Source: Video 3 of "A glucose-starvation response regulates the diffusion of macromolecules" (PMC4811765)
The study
The authors ask how sudden glucose withdrawal affects the physical properties of yeast cells. One approach is to digest the cell wall and use the shape of the resulting spheroplasts as a readout of the mechanics of the cytoplasm.

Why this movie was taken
According to the caption, these are budding yeast (S288c, bar1 deletion) treated with the mating pheromone alpha-factor for 4-5 h to make elongated cells (shmoos), kept without glucose for 1 h, then treated with zymolyase in glucose-free medium with 1 M sorbitol for 1 h at 30°C. For re-addition, cells were spun down and resuspended in dextrose medium with 1 M sorbitol. Single-panel grey transmitted-light view, no fluorescent marker. The green box marks one cell; its purpose is not explained. No clock or scale bar is visible; frame interval and the time since glucose return are not stated. Identification rests on the file number and caption; many cells look rod-like, so a mix-up with the companion fission yeast movies cannot be excluded.

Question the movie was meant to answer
What, if anything, happens to the shape of starved, wall-digested cells after glucose is given back?

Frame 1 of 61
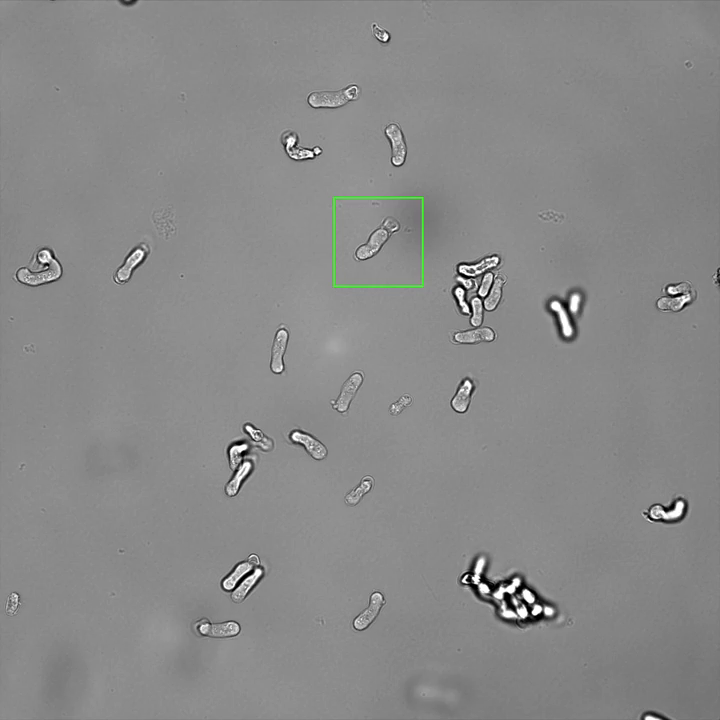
These are yeast cells whose shape is normally held by a stiff glucan-based wall pressed outward by turgor. Alpha-factor polarises growth of budding yeast into elongated shmoos, and zymolyase then digests the wall, with 1 M sorbitol balancing the osmotic pressure so the naked cells do not burst. A spheroplast with a fluid interior should round up, because membrane tension favours a sphere; one that stays elongated must be held by residual wall, the cortex or a solid-like cytoplasm. In other work, energy depletion acidifies the cytosol and immobilises tracer particles, and energy-depleted fission yeast stay rod-shaped even after leaving their wall (PMC4850707), although another study found larger tracers more mobile after glucose loss (PMC9996311). Returning glucose tests whether the resistance is reversible.

At this first time point most cells are still elongated, straight or bent, with few fully rounded bodies, so the starved form has largely persisted despite wall digestion. Several cells carry a thin cap at one end; in the boxed cell a boundary separates it from the rounded end of the contents, so it is probably loosened wall that the protoplast no longer fills, and digestion seems partial and uneven. A few faint, granular cells are probably lysed ghosts, which would not be expected to respond. The very bright cells may be denser or simply out of focus. The bent, unevenly wide outlines match the companion shmoo movies rather than the thin, straight rods of the fission yeast ones, so these are very probably budding yeast.

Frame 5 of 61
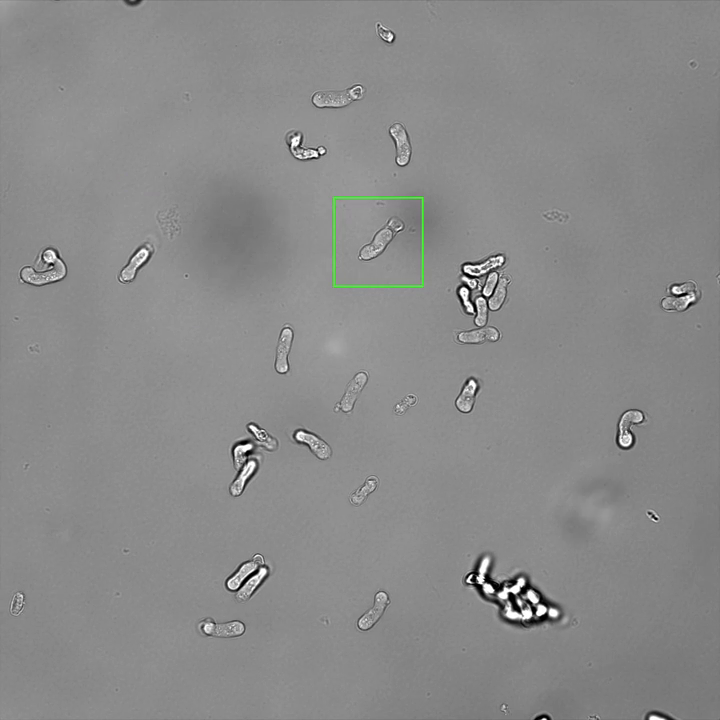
The attached cells have not measurably rounded, so any softening after glucose return has not yet become a general change of shape. Straight and curved cells keep their long axes, and the granular ghosts are unchanged, as expected for cells without an intact membrane.

The boxed cell may be the first to shift: its body next to the terminal cap looks slightly fuller and its far lobe narrower. If real, this would fit contents moving within a loosened wall, but a small tilt could give the same outline, so later frames must show whether it continues. With interval and delay unknown, the general lack of rounding cannot separate slow recovery of cytoplasmic mobility from restraint by residual wall.

The bright pair beside the cluster and the bright bent cell have left their places, and a hook-shaped cell has appeared nearby, perhaps that bent cell resettled. These cells were loosely attached, which favours focus over density for their brightness.

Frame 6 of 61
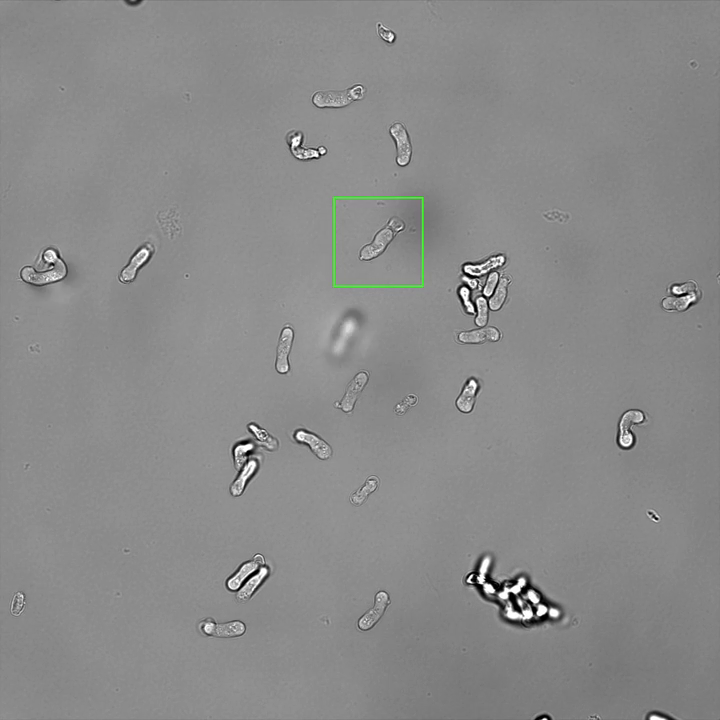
The attached cells hold their elongated or bent shapes over this single step, so glucose return still has no visible effect on shape. The boxed cell keeps its waist, its two lobes and its terminal cap, so the slight filling suspected earlier has not progressed and remains unconfirmed. One unchanged interval is weak evidence against softening, because recovery of ATP, pH and cytoplasmic mobility may take longer.

The one clear change is a cell arriving from suspension below the boxed cell, blurred but recognisable as a rod. It is probably settling, as an intact cell denser than the sorbitol medium would. Because it already looks elongated before coming to rest, attachment to the glass is unlikely to be what keeps these cells long. Residual wall, or a cytoplasm and cortex that still resist rounding, remain the better candidates, though blur hides this cell's true outline.

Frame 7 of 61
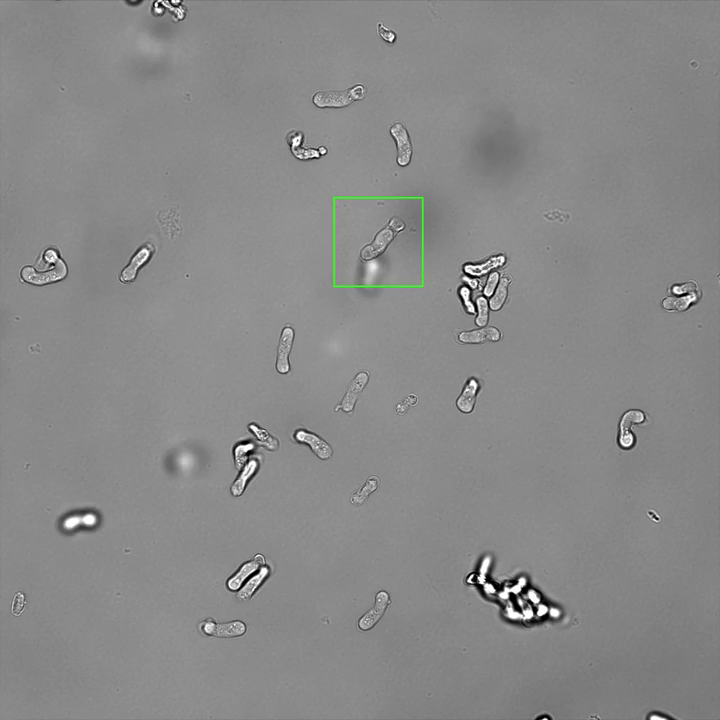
The boxed cell may have changed locally: its far lobe, tapered with a small nub at the tip one frame ago, now ends in a rounder, smoother curve, while the waist and terminal cap remain. If real, the protoplast is filling or reshaping that end inside loosened wall, as a cytoplasm regaining fluidity might allow. However, an out-of-focus cell now lies against this lobe and could distort its outline or nudge it. This also runs against the narrowing of that lobe suspected at frame 5, so no steady trend is established. The other attached cells keep their long or bent forms, so general rounding has still not begun.

The blurred rod I described as settling has left its place, so it was still drifting; the cell now beside the boxed one may be the same. Other unattached cells have arrived, including a bright, blurred two-lobed rod, showing that suspended cells can remain elongated too.

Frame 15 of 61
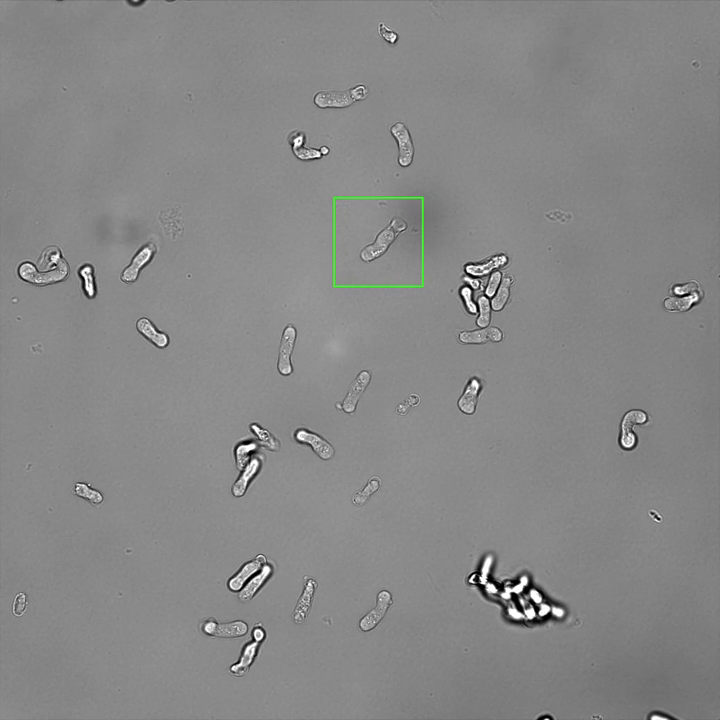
Glucose return has not rounded most cells, which keep their long axes over these eight frames, but two have begun to reshape. In the boxed cell the rounding suspected at frame 7 holds after the blurred neighbour has gone: the far tip stays blunt, the small fragment that marked the tip has sat on its flank since frame 8, and the cytoplasm at the tip clears of bright granules. Probably the protoplast has begun to bulge past a weakened piece of wall, with fluid cytosol leading and organelles lagging.

The curved cell at the far left margin is doing the same. From about frame 11 its free end swells into a rounder lobe, and by frame 15 a thin outer line stands off from the contents at the bend, as if the protoplast were coming away from its wall. Both cells suggest contents able to flow, although wall weakening may be what lets them start.

Several suspended cells also come to rest, and some that looked very bright while drifting become ordinary grey rods with visible granules, so their brightness was largely focus rather than density. They arrive already elongated, so attachment did not create their shape. One newcomer near the lower group has a small round body at one end, possibly protoplast escaping through a wall gap, but its formation was not seen.

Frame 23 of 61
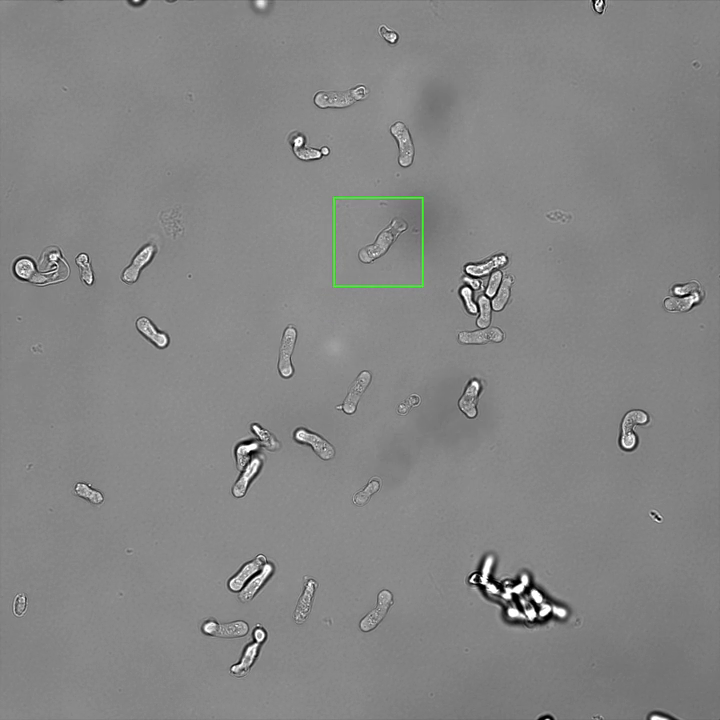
The curved cell at the far left margin is emptying its wall by steady flow. From frame 16 the trailing end of its contents pulls away from the old envelope and retreats frame by frame, while its free end grows into a near-sphere about 16% wider than at frame 15. By frame 23 a short plug of cytoplasm still feeds the sphere, and a thin envelope keeps the original bend without contents. The wall therefore held the old outline, and the freed part can round, probably under membrane tension with any remaining turgor. In the companion movie of cells kept without glucose, many protoplasts also come away from the wall but keep bent or elongated forms, so this rounding fits fluidity regained with glucose, while local wall failure probably decides which cell starts.

The boxed cell advances too: its far lobe reaches farther and widens slightly, with a smooth, granule-free front, and at the other end its contents draw back from the terminal cap from about frame 19. Both ends moving the same way suggest flow of the whole protoplast rather than tilt. A third cell, below the cluster, pushes out a blunt bulge at its lower end from about frame 21. Most other cells have not rounded, so the response is individual rather than synchronous.

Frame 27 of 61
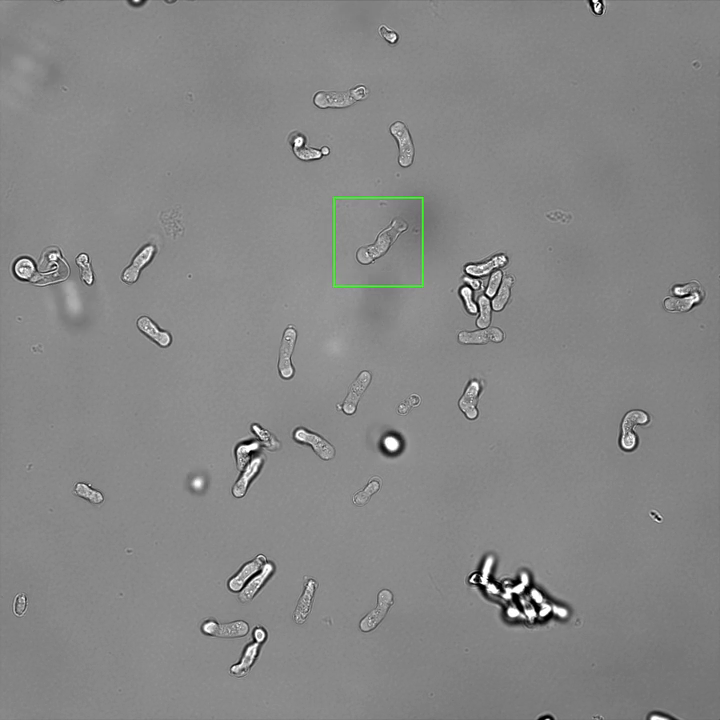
The boxed cell is now plainly extruding its protoplast. Its far lobe, widening since before frame 23, grows about 12% in diameter by frame 27 into a smooth, rounded bulb set off from the body by a neck, and the small fragment that once marked the tip now sits at that neck. No neighbour touches the lobe, and the gap between the contents and the terminal cap keeps lengthening. Probably protoplast is being pushed through a weak place in the residual wall, with membrane tension rounding the freed part while the remaining envelope keeps the rest long. The cytoplasm must flow at least locally, as expected if glucose restores fluidity, although continued wall failure may set the start.

The curved cell at the margin is farther along the same gradual course: its plug of cytoplasm shortens as its sphere grows slightly. The bulge below the cluster has become a round knob on a narrow base, and most other cells remain elongated. Two round, out-of-focus bodies drift in; they could be fully rounded spheroplasts or rods seen end-on.

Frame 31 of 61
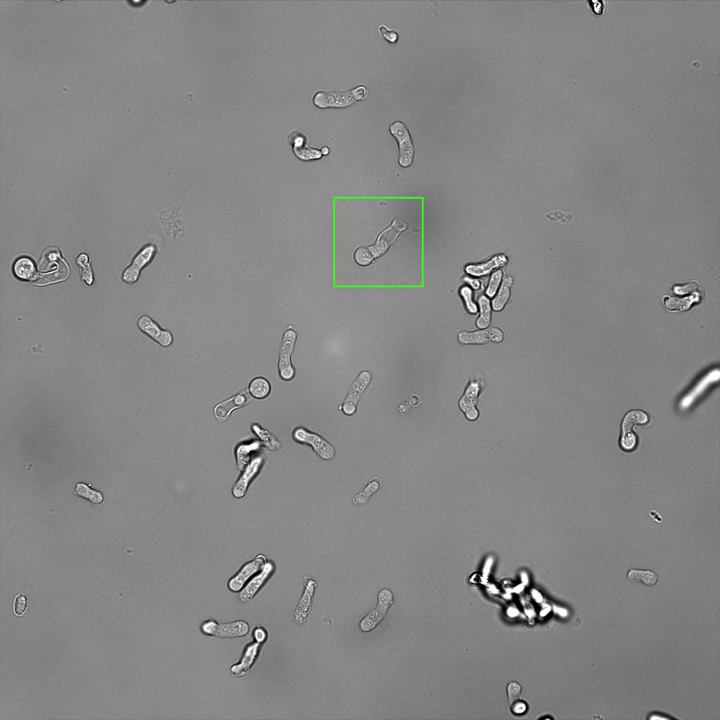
The boxed cell keeps extruding: its bulb is larger and more nearly spherical than at frame 27, while the part near the terminal cap looks paler and more like an empty sleeve. Probably its protoplast is flowing out through a gap in the wall, with membrane tension rounding the freed part. The direction has now held over many frames, so tilt is an unlikely explanation.

A newcomer shows what may be the endpoint. Arriving by frame 28 and in focus by frame 29, it carries a smooth, granule-filled sphere, wider than the attached thin sleeve, which retains one small round body. The sphere is thus probably protoplast outside its old wall, though its exit was not seen. It may be one of the round drifting bodies from frame 27, favouring a spheroplast over an end-on rod.

Smaller, smooth end bulbs now stand out on the upright cell left of centre and on the rod to its right, and the capped cell above the box has a clear, granule-free end, so more cells are probably beginning the same process. Most others stay elongated. Fluid cytoplasm seems necessary for this rounding, while wall release probably sets its timing.

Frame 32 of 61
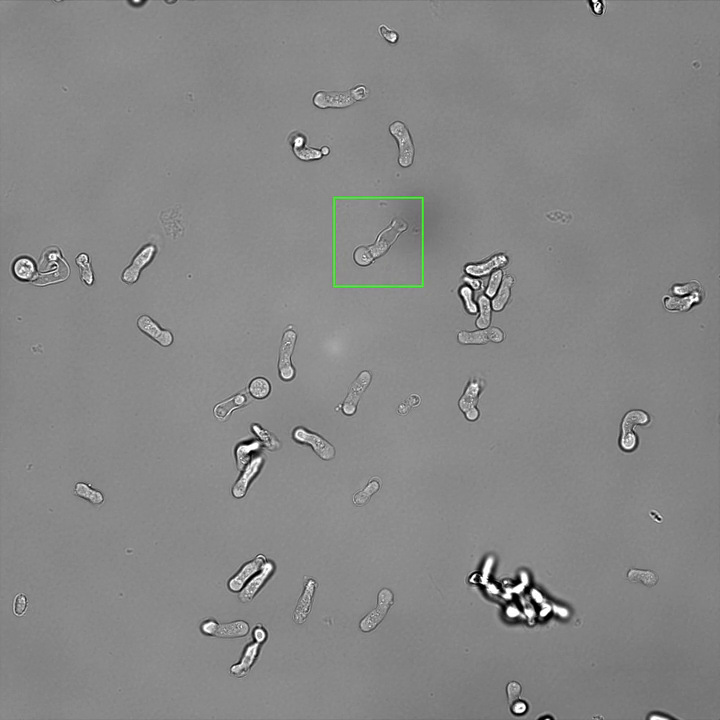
Over this single step the rounding system is steady. The boxed cell keeps its near-spherical bulb, neck and paler sleeve with no measurable further growth, so its extrusion is slow on this timescale. The two spheres already sitting beside their old envelopes also hold their size, which suggests their membranes are intact and the sorbitol is still balancing them osmotically. The cell below the cluster keeps the round, necked knob it already had, so its extrusion too is gradual rather than jumping forward here.

The one change is in the two-lobed cell that came to rest near the right margin just before: its edge loses contrast and its interior looks more granular. It may be losing its contents through a damaged membrane, though settling into focus could give the same look.

The clustered cells and most isolated ones remain elongated, so release is still cell by cell. The bright rod near the right margin has drifted off, so its loss is not a shape response.

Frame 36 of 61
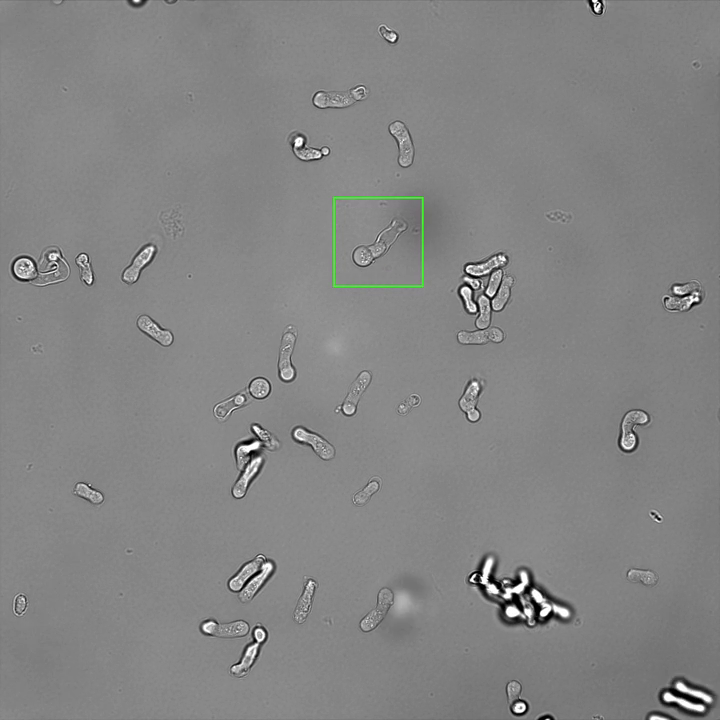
The boxed cell keeps emptying into its bulb, which by frame 36 is slightly larger, nearly round and more granular. The material left behind the neck now ends in a rounded edge, with a paler sleeve beyond it. Probably the trailing protoplast is withdrawing from the old wall as membrane tension drives cytoplasm through the gap. Granules appearing in the bulb suggest that organelles or other inclusions are moving too, not just clear fluid, though a small focus shift could also reveal them.

The cell below the cluster supports the advance suspected at frame 32: its lower bulge protrudes a little farther on a tighter neck. The long upright cell left of centre may be starting similarly, with contents drawing away from its upper tip and leaving a clear envelope.

The established spheres are stable, and most cells remain elongated, including newly arrived rods. Rounding therefore still appears paced by each cell's wall release, leaving glucose's role unproven.

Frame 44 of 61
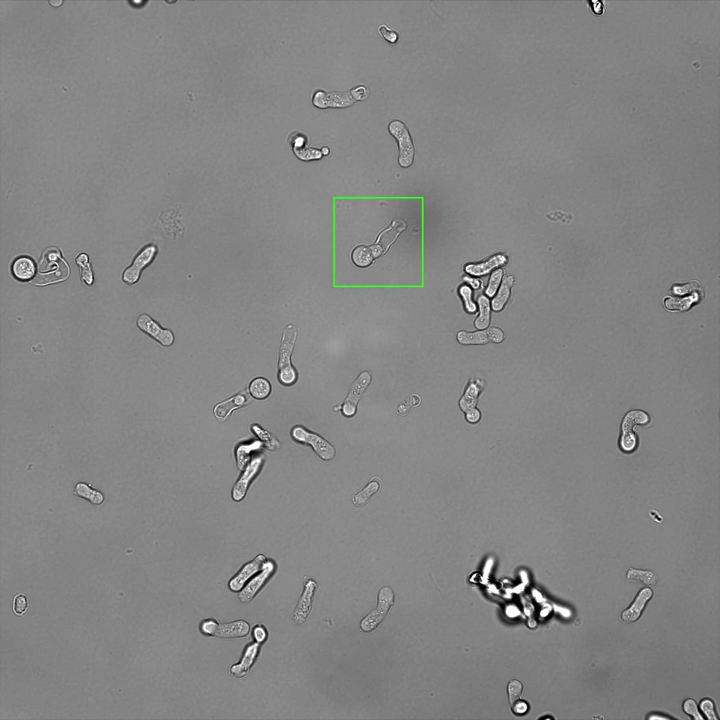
The boxed cell has moved most of its remaining protoplast through the neck. The bulb is slightly larger, and the plug behind it has shortened to a small rounded remnant with a long, pale sleeve beyond. The sleeve keeps its length and bend as it empties, direct support for residual wall having held the old shape while the contents flow and round under membrane tension.

The upright cell left of centre follows the same course: its basal bulb grows by roughly one seventh in diameter, and the empty sleeve at its upper tip lengthens through frames 38 and 40. That confirms the withdrawal suspected at frame 36, although at frame 44 the trailing edge of the contents is blurred. The rod to its right keeps a smaller, smooth bulb at its lower end, which is only beginning to enlarge.

The knob below the cluster keeps growing, by about a tenth in diameter, and granules now appear in it, so organelles or other inclusions are following the clear cytoplasm through the neck. A cell in the bright clump extends a small round knob. The older spheres beside their sleeves are nearly stable, and many rods remain long, including one newly settled near the right margin. Release is gradual and out of step, as expected if fluid contents await local wall failure; cells kept without glucose in the companion movie leave their walls without rounding like this, which points to glucose for the fluidity.

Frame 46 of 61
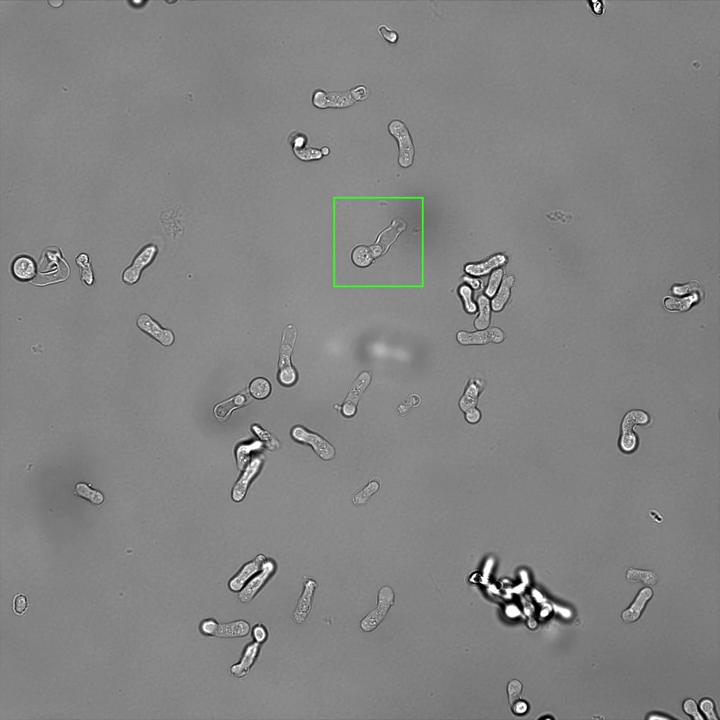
The upright cell left of centre is probably still drawing its protoplast down into its basal bulb. The bulb keeps its rounded form, while the granular contents in the shaft now seem to end in a clearer edge below the upper tip, leaving a pale, empty-looking sleeve above. This resolves some of the doubt at frame 44 and favours withdrawal from the tip, the same route the boxed cell took. The sleeve stays long as it empties, so residual wall rather than the cytoplasm probably preserves that outline. A slight focus change could exaggerate the edge over only two steps.

The boxed cell is nearly steady, with its sphere, small remnant behind the neck and pale sleeve all retained, so its transfer has slowed or paused. The older spheres remain intact, and most rods, including those in the cluster, show no new rounding. A blurred elongated body drifting in at the centre is too far out of focus to judge. Release remains gradual and cell by cell.

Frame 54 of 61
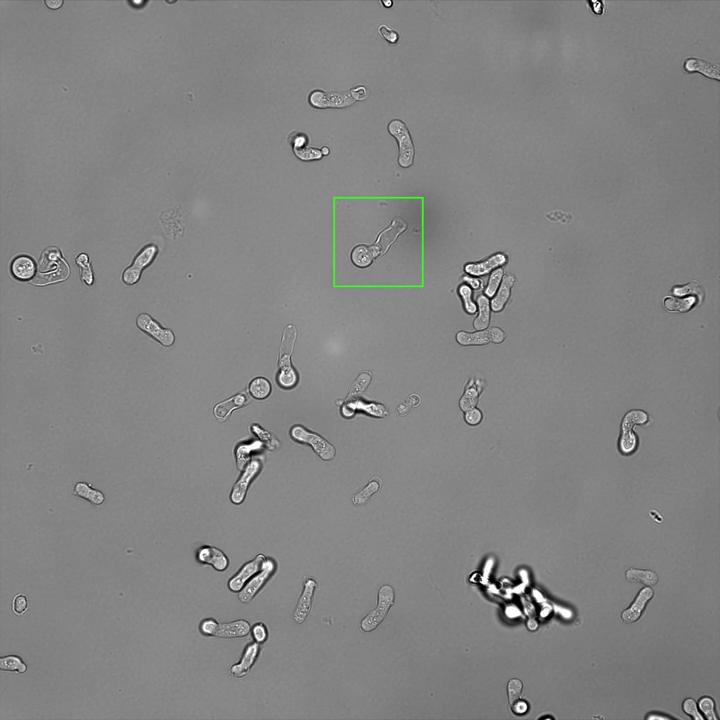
The upright cell left of centre is still emptying its old wall into its basal bulb, which confirms the withdrawal suspected at frame 46. The bulb is fuller, and the granular plug in the shaft now ends lower, leaving a longer pale sleeve that keeps its shape without contents. The edge retreats steadily, so a focus shift is now an unlikely explanation. Residual wall evidently holds the long outline, while the protoplast flows and probably rounds under membrane tension.

The boxed cell is close to finishing: the distinct round remnant behind its neck has shrunk to a small, irregular bit beside a granular sphere. Most of it has probably merged into the sphere, though some may have collapsed in place. The sphere below the cluster grows by about a tenth in diameter, so it is one of the most active cells here. The capped cell above the box now has a rounded, granule-free lobe opposite its cap, with the granules gathered behind it.

The rod right of the upright cell had a plain round bulb at its lower end until frame 49; a newcomer landing at frame 50 now partly covers it, so its later growth is hard to follow. Older spheres stay intact, and most rods, including new arrivals, remain elongated. Release remains asynchronous, with wall failure the likely timer.

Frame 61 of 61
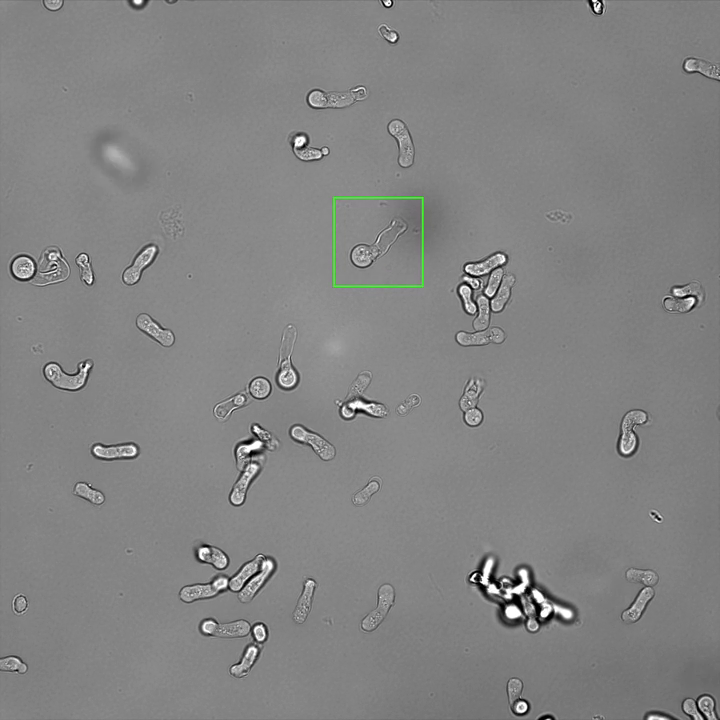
The boxed cell has nearly completed its escape. The last material behind the neck has shrunk to a small trace, leaving a granular sphere beside an empty sleeve that is still long and bent. The upright cell left of centre follows, its plug retreating slightly farther toward the basal bulb. The capped cell above the box is well started: the smooth lobe opposite its cap is wider, and its granules trail behind, so clear cytoplasm probably leads while larger contents lag. The sphere below the cluster and a knob on a cell in the bright clump have also grown.

Three more cells settle, one curved and two rod-like, all still elongated. They presumably had as long in glucose as their attached neighbours, so glucose exposure alone does not set when a cell rounds; local wall failure is the likelier timer.

By the end, at least eight cells carry a rounded, partly or wholly released protoplast, but many remain long. The movie shows that contents can flow after glucose return. The companion starved cells, digested in the same way, mostly keep elongated protoplasts even where these have left the wall, so glucose probably restored that fluidity.

